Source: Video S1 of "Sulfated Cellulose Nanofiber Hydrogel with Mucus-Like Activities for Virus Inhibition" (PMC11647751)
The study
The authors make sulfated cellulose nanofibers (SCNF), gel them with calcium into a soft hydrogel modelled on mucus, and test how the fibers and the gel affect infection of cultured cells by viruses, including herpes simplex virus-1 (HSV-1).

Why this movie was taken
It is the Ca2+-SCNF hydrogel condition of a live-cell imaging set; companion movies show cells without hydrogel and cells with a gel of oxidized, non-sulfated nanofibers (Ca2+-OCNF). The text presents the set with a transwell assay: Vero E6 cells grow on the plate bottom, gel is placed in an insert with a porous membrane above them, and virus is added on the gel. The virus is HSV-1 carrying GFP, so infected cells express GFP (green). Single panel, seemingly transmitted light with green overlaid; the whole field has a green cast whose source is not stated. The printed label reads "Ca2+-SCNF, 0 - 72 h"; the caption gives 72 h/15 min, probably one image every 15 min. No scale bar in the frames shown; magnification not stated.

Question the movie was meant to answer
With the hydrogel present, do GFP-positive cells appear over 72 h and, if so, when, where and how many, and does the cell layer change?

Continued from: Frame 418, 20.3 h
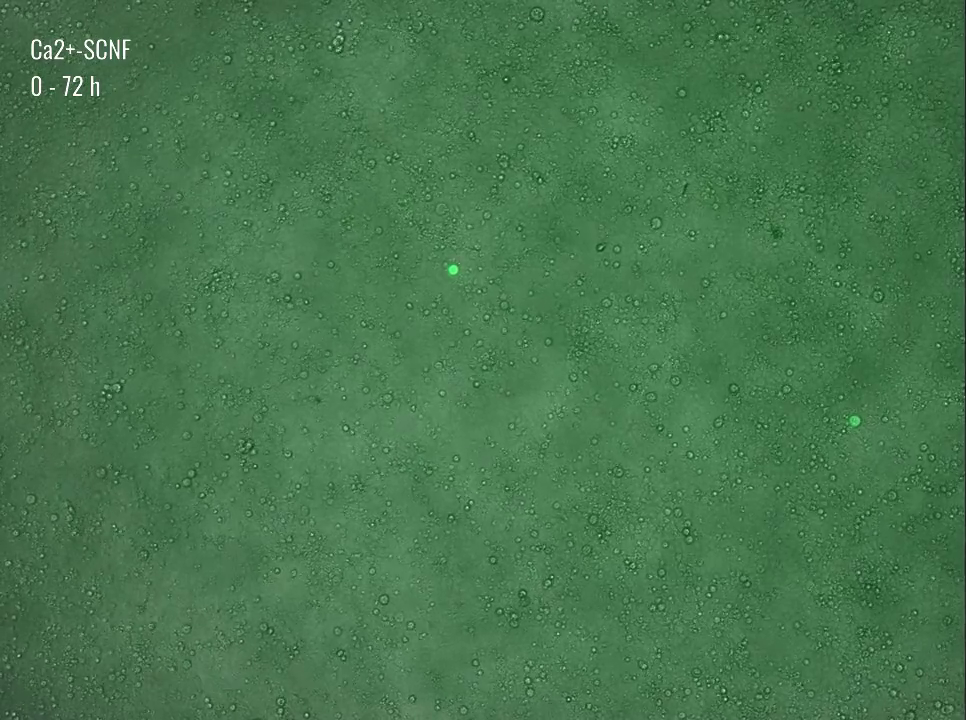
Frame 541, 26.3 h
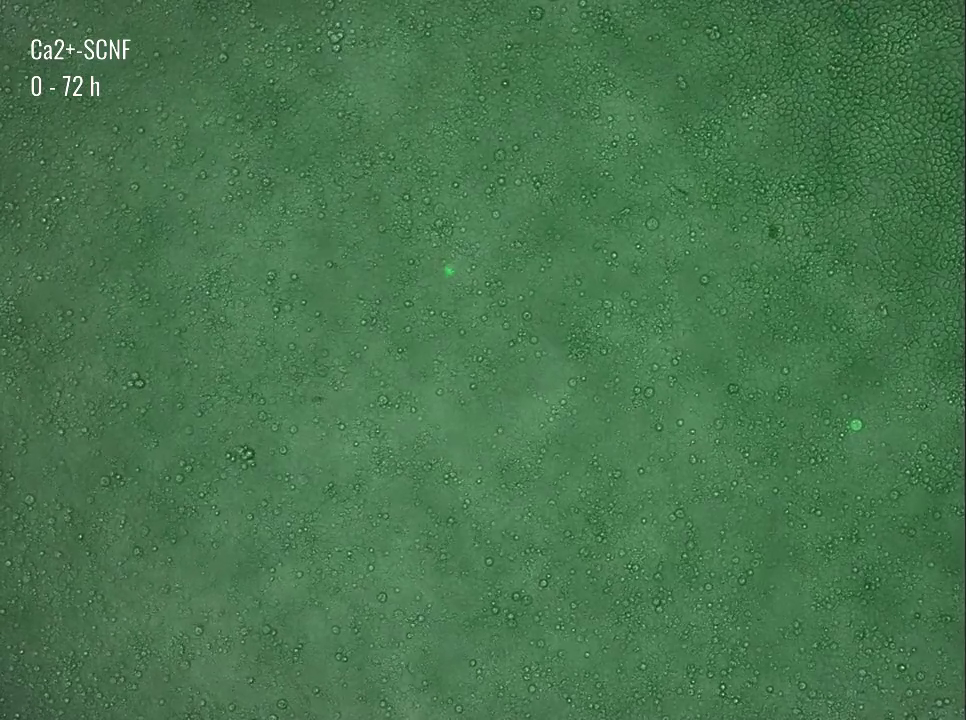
The central infected Vero E6 cell appears to die near the end of this interval. It holds its GFP as a smooth sphere to about 23.3 h, shrinks slightly by 24.3 to 25.4 h, then within about an hour becomes a dim, ragged remnant. So fast a loss of a stable protein suggests that the membrane ruptured and GFP leaked out, some 16 hours after the reporter first showed. Lysis late in HSV-1 infection would explain this, although fragmentation or partial detachment could look similar.

Any virions it released could now reach neighbours, but none is GFP-positive yet. A granular cluster gathers just beside it from about 23.3 h, without reporter, so it may be dying cells or debris rather than spread. The right-hand cell stays round and keeps its GFP, though it looks slightly paler.

Toward the upper right, closely packed cobblestone outlines emerge, probably through focus, showing that the sheet there is still closed.

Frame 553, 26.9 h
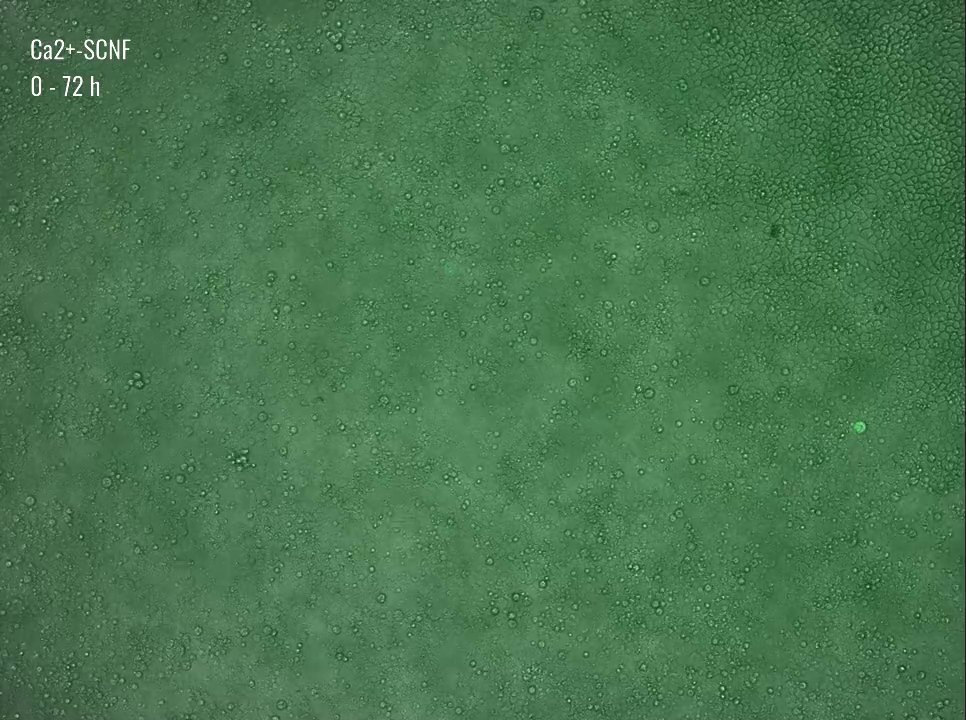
The central infected Vero E6 cell finishes dying in two steps. Its ragged remnant still holds a bright patch of GFP through 26.4 h, then loses nearly all of it by 26.6 h, leaving a faint, diffuse ghost in the same place at 26.9 h. A soluble protein vanishing this fast, while a trace stays put, fits the last membrane-enclosed part rupturing and its GFP leaking out better than the whole cell drifting away. Cell outlines sharpen toward the upper right at the same time, so a focus shift may contribute, but the right-hand cell keeps its signal, which makes that a poor full explanation.

That second cell stays round and bright but slips slightly at the last step, so it is probably intact and only weakly attached. No neighbour of either cell is GFP-positive. Virus released by the lysis would need hours to show as reporter, so spread from it cannot yet be judged.

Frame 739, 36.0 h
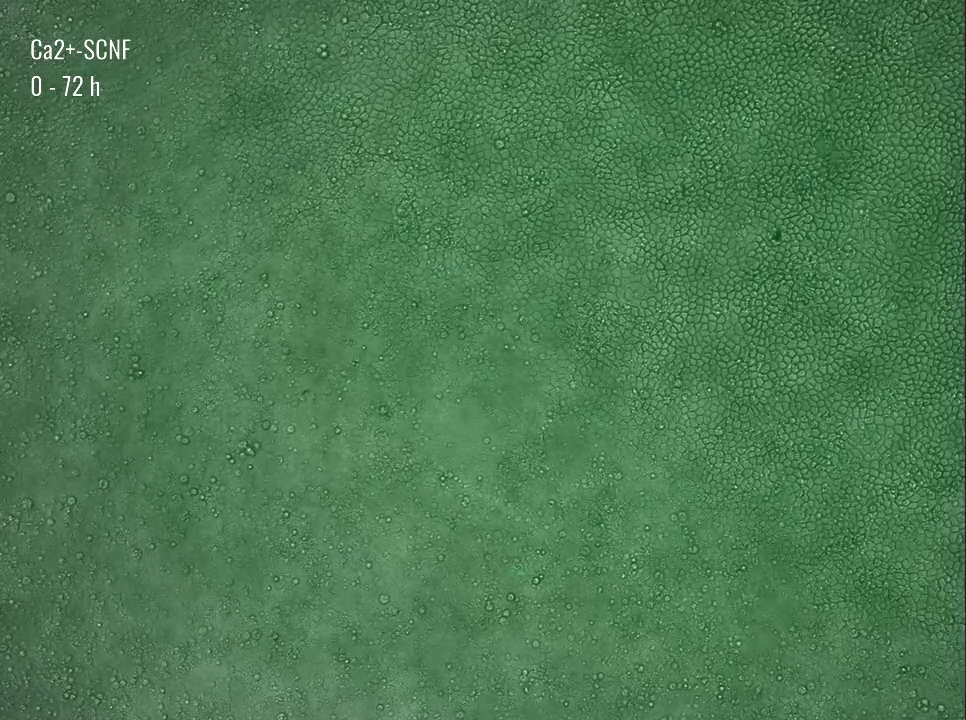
The last bright GFP-positive cell of the first wave dies, while weak signs of later infection begin elsewhere. The right-hand Vero E6 cell stays round and bright through about 30.5 h. One imaging step later its body is gone, leaving a faint, wider haze of GFP with fine granules in the same place, which fades over the next few hours. Like the central cell, it probably ruptured and leaked its GFP, about 21 h after its signal began rising; simple detachment would not be expected to leave such a residue.

Low in the centre, a small granular patch of weak signal becomes visible by about 29 h, holds its place and slowly strengthens. A granular cluster between the upper left and the centre also gains a little signal. Both are several times dimmer than the early cells, so new infection in the sheet is likely but tentative. GFP takes hours to follow entry, so the low-centre cells were probably infected before the central cell lysed. Late virus from the gel could have done this, as could earlier progeny, since HSV-1 particles can leave living cells one by one through exocytosis (PMC10883806).

No reporter spreads around either dead cell. Cobblestone outlines become resolvable across most of the right half while round bodies fade there, probably mainly through focus moving onto the sheet. The sheet is closed where the right-hand cell sat, with no plaque, so that cell probably rested on top of it.

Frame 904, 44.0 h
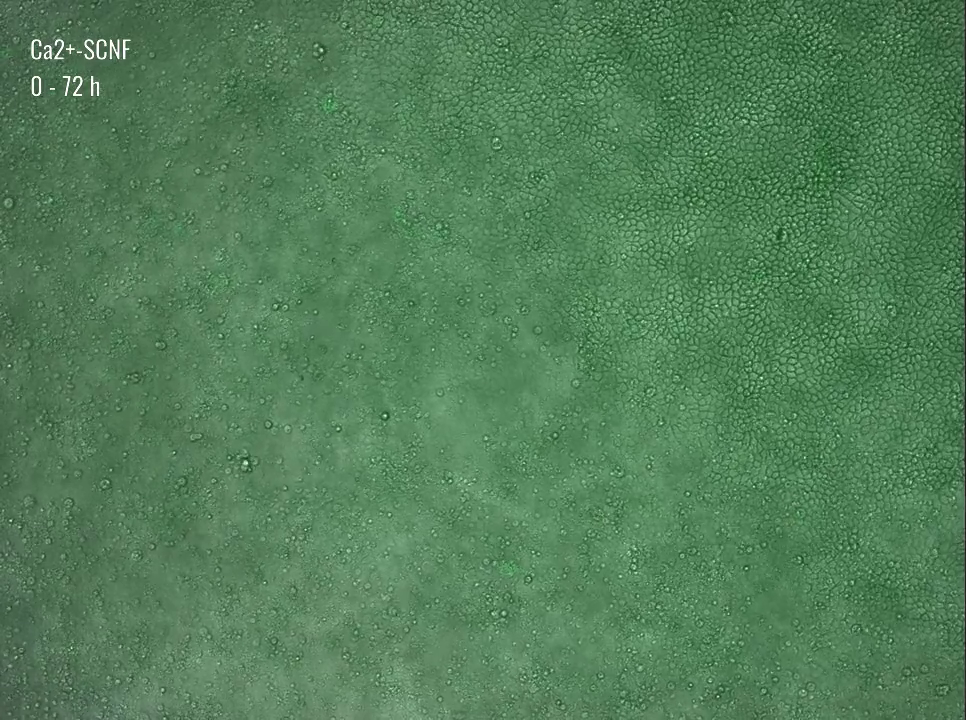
A scattered second wave of HSV-1 gene expression takes hold in the Vero E6 layer. The low-centre patch strengthens through 39 to 42 h and persists at 44 h. A patch toward the upper left is distinct by about 38 h and is the strongest by the end, and the cluster between it and the centre roughly doubles its signal. On the right, just below a small dark body that gains a rounded outline during these hours, a weaker patch is detectable from about 39 h, with another toward the upper right. These sites hold their place and look patchy and flat, unlike the earlier bright spheres, so they probably lie in the sheet, each perhaps a few cells. All remain much dimmer than the early cells.

Their wide separation argues against simple cell-to-cell spread from one focus. Progeny from the early cells could have drifted through the medium, released before or at lysis, and late virus crossing the gel fits equally well. The cobblestone sheet remains closed where resolvable, including over the right-hand patch, with no plaque, so any damage lags behind the reporter.

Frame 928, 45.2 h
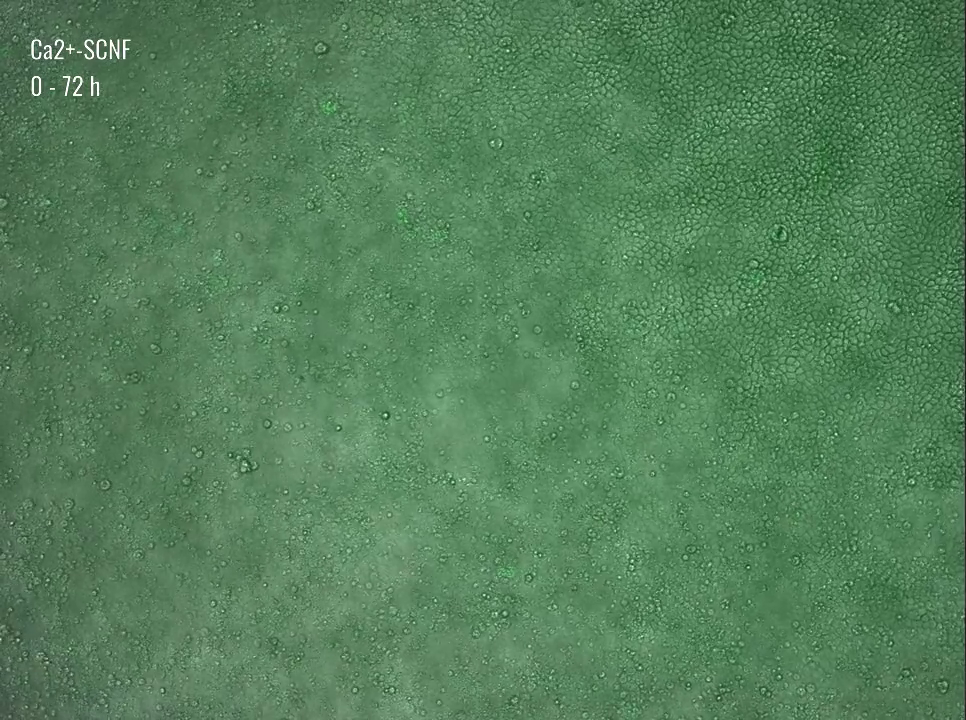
HSV-1 gene expression strengthens at the scattered sites in the Vero E6 layer. The low-centre and upper-left patches hold their positions, the latter gaining slightly. The cluster between the upper-left patch and the centre brightens from about 44.6 h and a second group of small spots beside it becomes clearer, so several neighbouring cells are probably positive there. The weak patch on the right, just below the dark-centred round body, also becomes easier to see by 45.2 h, and a fainter one at left remains uncertain.

The right-hand patch lies among cobblestone outlines that are still closed, so these cells probably belong to the sheet and have yet to round up. Sites this far apart, all still dim and developing over the same hours, suggest seeding at broadly similar times, by progeny from the earlier cells or by virus crossing the gel; the movie cannot separate these. The lobed clump at lower left only rearranges, without GFP.

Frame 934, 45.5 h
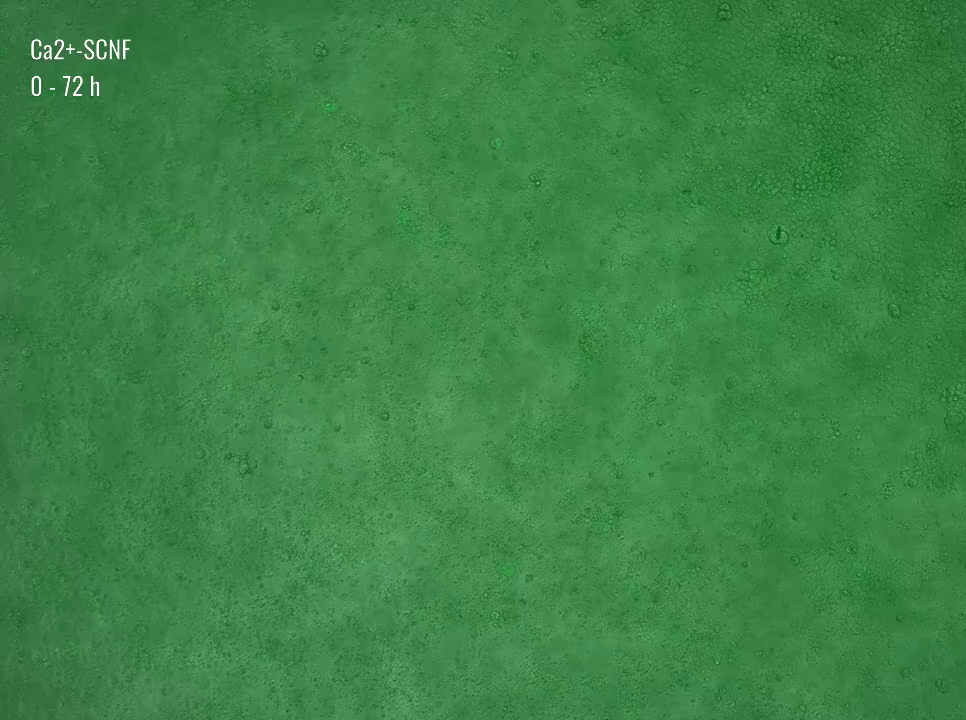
The infected sites in the Vero E6 layer have probably not changed. Within one imaging step, the transmitted-light contrast drops, the diffuse background rises across the whole field and cell borders blur everywhere, too fast and uniform for GFP synthesis or for lysis of the sheet. The movies without gel and with the non-sulfated gel show an abrupt change in background and contrast at the same time, so the shared cause is probably a change in focus and in exposure or display scaling, or handling of the whole plate, not an effect of this gel.

The low-centre and upper-left patches, and the spotted cluster between the upper-left patch and the centre, keep their GFP in the same places. The right-hand patch below the dark-centred round body also persists at lower contrast. They stand out less, which reflects the brighter background more than loss of reporter. Faint spots near the upper-left patch are too uncertain to count as new infections.

Cells toward the upper right look more bead-like, but with focus altered this cannot be read as virus-induced rounding. Large round bodies hold their positions, so the layer was not grossly displaced.

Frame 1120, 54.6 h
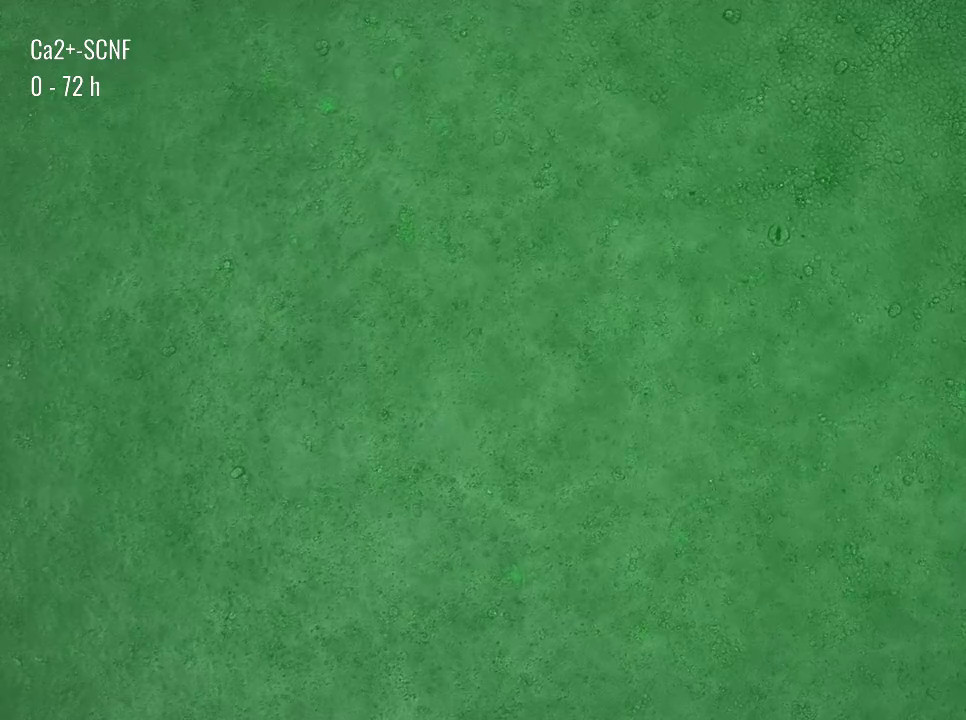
HSV-1 infection persists at scattered sites in the Vero E6 layer without growing into a clear plaque. The upper-left and low-centre patches keep their GFP and places for the whole nine hours and both look somewhat stronger at the end, so these cells probably remain intact and are still expressing viral genes. The cluster between the upper-left patch and the centre also persists, although its bright spots come and go. The right-hand patch below the dark-centred round body weakens after about 47 h but does not disappear, and with borders blurred there, defocus explains this as well as loss of infected cells. Two weak new sites develop toward the lower right from about 53 h.

Spread therefore looks slow. Few infectious progeny, or capture of released virions by fibers that have crossed the membrane, could explain this. The sites stay separate, so arrival of single virions through the fluid suits them better than contact spread.

Toward the upper right, the packed, bead-like area breaks up into scattered round bodies, and resolved cobblestones retreat toward the corner. Cells may be rounding or detaching there, but little GFP accompanies the change and borders are blurred elsewhere too, so focus remains a strong alternative.

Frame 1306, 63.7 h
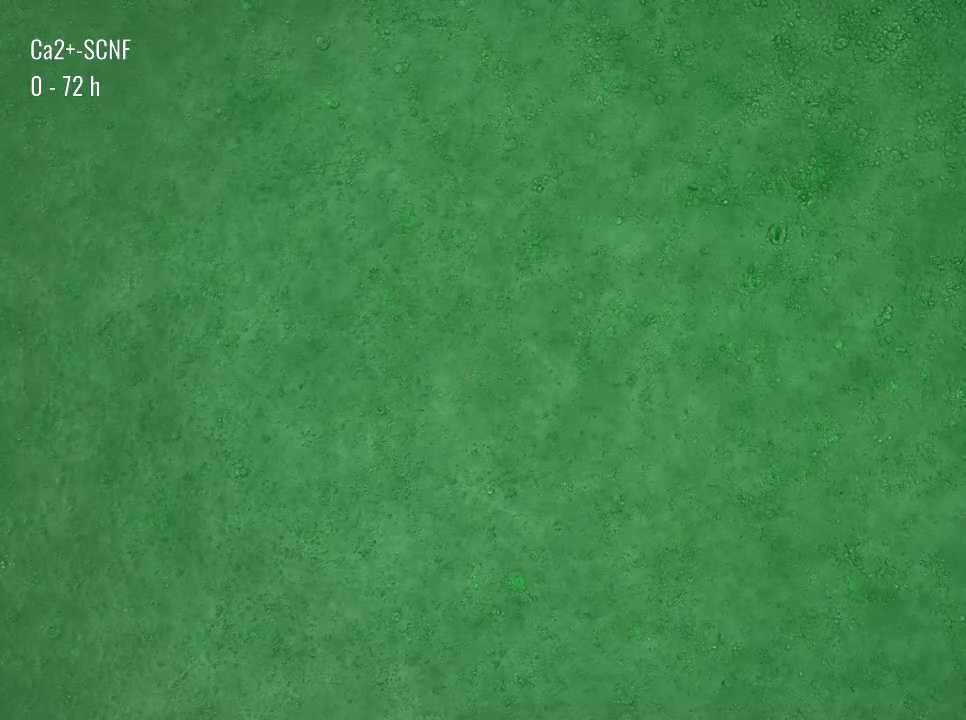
HSV-1 gene expression is now showing in more cells, mostly on the right side of the Vero E6 layer, still as small separate sites and not one expanding plaque. The right-hand patch just below the dark-centred round body, present since about 39 h but weak after the focus change at 45.5 h, roughly doubles its signal by 57.6 h and then holds. Its lumpy texture suggests several neighbouring cells expressing viral genes while rounding or blebbing. The lower-right signal gains a further distinct site at 56 to 57.6 h, a spot at far right rises from about 59 h to a peak near 62 h, and weak signal develops among the round bodies toward the upper right by 62 h. Below the spotted cluster between the upper left and the centre, another small site emerges by 62 h. Progeny from the older sites could have seeded these, as could late virus crossing the gel.

The upper-left and low-centre sites keep their GFP, the latter looking stronger and more compact. In the upper-right corner, fine cobblestones give way to coarser round bodies. With GFP now nearby, virus-induced rounding becomes more plausible, though most of those bodies lack clear signal and focus may contribute.

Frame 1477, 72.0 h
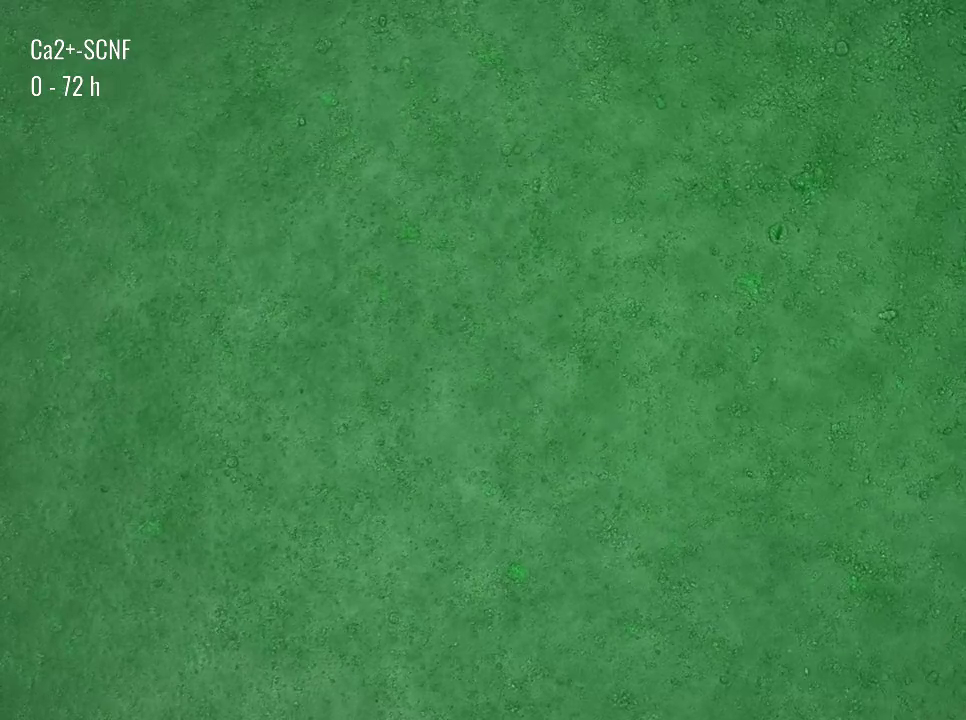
HSV-1 infection ends the movie as several small, scattered sites in the Vero E6 layer, some still growing but none an expanding plaque. The clearest gain is in the cluster below the dark-centred round body. Its GFP brightens and spreads over a somewhat wider, lumpy patch between about 66 and 70.6 h, then holds, as expected if infected cells keep making the reporter and perhaps a few neighbours join. A faint area at lower left becomes a distinct patch by 70 to 72 h, and weaker signal appears near the top centre and among the round bodies at upper right. The upper-left and low-centre sites persist, while small spots at far right fade, probably through cell loss or defocus.

No gap opens where the layer can be resolved, although blurred borders could hide early damage. The gel therefore did not block infection completely. Clear GFP still covers only about 0.2% of the field at 72 h, whereas broad plaques cover roughly 9 to 10% in the companion movies without gel and with the non-sulfated gel. That contrast supports reduced virus delivery or capture of progeny by the sulfated gel, within the limits of one field per condition.

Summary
Vero E6 cells form a closed epithelial sheet, and GFP reports HSV-1 gene expression in cells the virus has entered. In other work, HSV-1 attaches to heparan sulfate; the sulfated fibers probably compete for that attachment, while the gel may slow diffusion.

A body in a loose lower-left clump gained signal steadily from about 5.3 h, then lost it between 9.1 and 9.7 h as it broke into lobes; it was probably a short-lived infected cell, though dying material remains possible. Two distant cells accumulated GFP from about 9 to 10 h and stayed round and bright at 20.3 h. The central one became irregular at about 25.9 h and lost nearly all its GFP by 26.6 h; the right-hand one vanished within one step at about 30.6 h. Both left a faint residue in place, so both probably lysed. Neither gained positive neighbours.

A second set of dimmer, flatter, scattered sites emerged in the sheet: low in the centre from about 29 h, upper left by 38 h, and on the right from about 39 h, with more on the right from about 53 h and at lower left by 72 h. They could have been seeded by progeny or by late virus crossing the gel. Most persisted and slowly brightened, but no expanding plaque formed.

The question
GFP-positive cells do appear with the gel present, but few. None is convincing at 0 h, one candidate shows at 6.6 h, two single cells at 20.3 h, at least four scattered sites at 44.0 h, and roughly ten small sites at 72.0 h, some weak. They lie far apart, on both sides and low in the centre. The sheet is clearly closed on the right at 44.0 h; by 72.0 h most borders are unresolved, so late damage cannot be excluded, though no plaque or bare gap is visible.

The companion movies make the contrast clear. Clear GFP appears at about 7 h without gel and about 7.5 to 8 h with the non-sulfated gel. At 13.6 h about 10 and 32 sites are positive there, against 2 here; at 72 h GFP covers about 9 and 10% of the field in broad plaques, against about 0.2% here. In these fields the sulfated gel thus reduced the number of infected cells and their spread far more than it delayed the first one, and the non-sulfated gel did not do the same. Each condition is one field, and a change in focus or exposure at 45.5 h, shared by all three movies, limits late counting.

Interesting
First, the early cells died without GFP-positive neighbours. Without gel, most early cells grew into clusters or plaques, but with the non-sulfated gel more than half of the early positive sites were also gone by 36 h. A dead-end first infection is therefore not unique to the sulfated gel, although other cells there did seed plaques. Poor contact with the sheet, few progeny (single infected cells vary widely, PMC6570482) or capture of virus by fibers could explain it. I am confident of the missing local spread, but not of its cause. Titrating virus from the medium, and confocal imaging with a membrane dye, would help.

Second, the second wave began low in the centre only two to three hours after the central cell lysed and before the right-hand one did. Its first cells were probably infected earlier, by virus still crossing the gel or by progeny released from living cells, as HSV-1 particles can leave by exocytosis (PMC10883806). Confidence is moderate. Removing the insert at about 12 h, or adding neutralizing antibody below it, would separate these sources.

Third, the second-wave sites kept their GFP for 30 h or more, yet stayed small and dim. Single-virion seeding with capture of progeny by dissolved fibers, or slow gene expression, could explain this. Confidence is moderate for the slow growth and low for its cause, because brightness also depends on focus. Washing the fibers out at 45 h and following plaque growth would test it.

Fourth, cobblestones in the upper right, sharp at 44.0 h, gave way to coarse round bodies by 72.0 h, mostly without clear GFP. Crowding, nutrient depletion, altered calcium or virus damage could cause this, but confidence is low because focus changed. Uninfected gel controls with autofocus and junction and viability stains would test it.

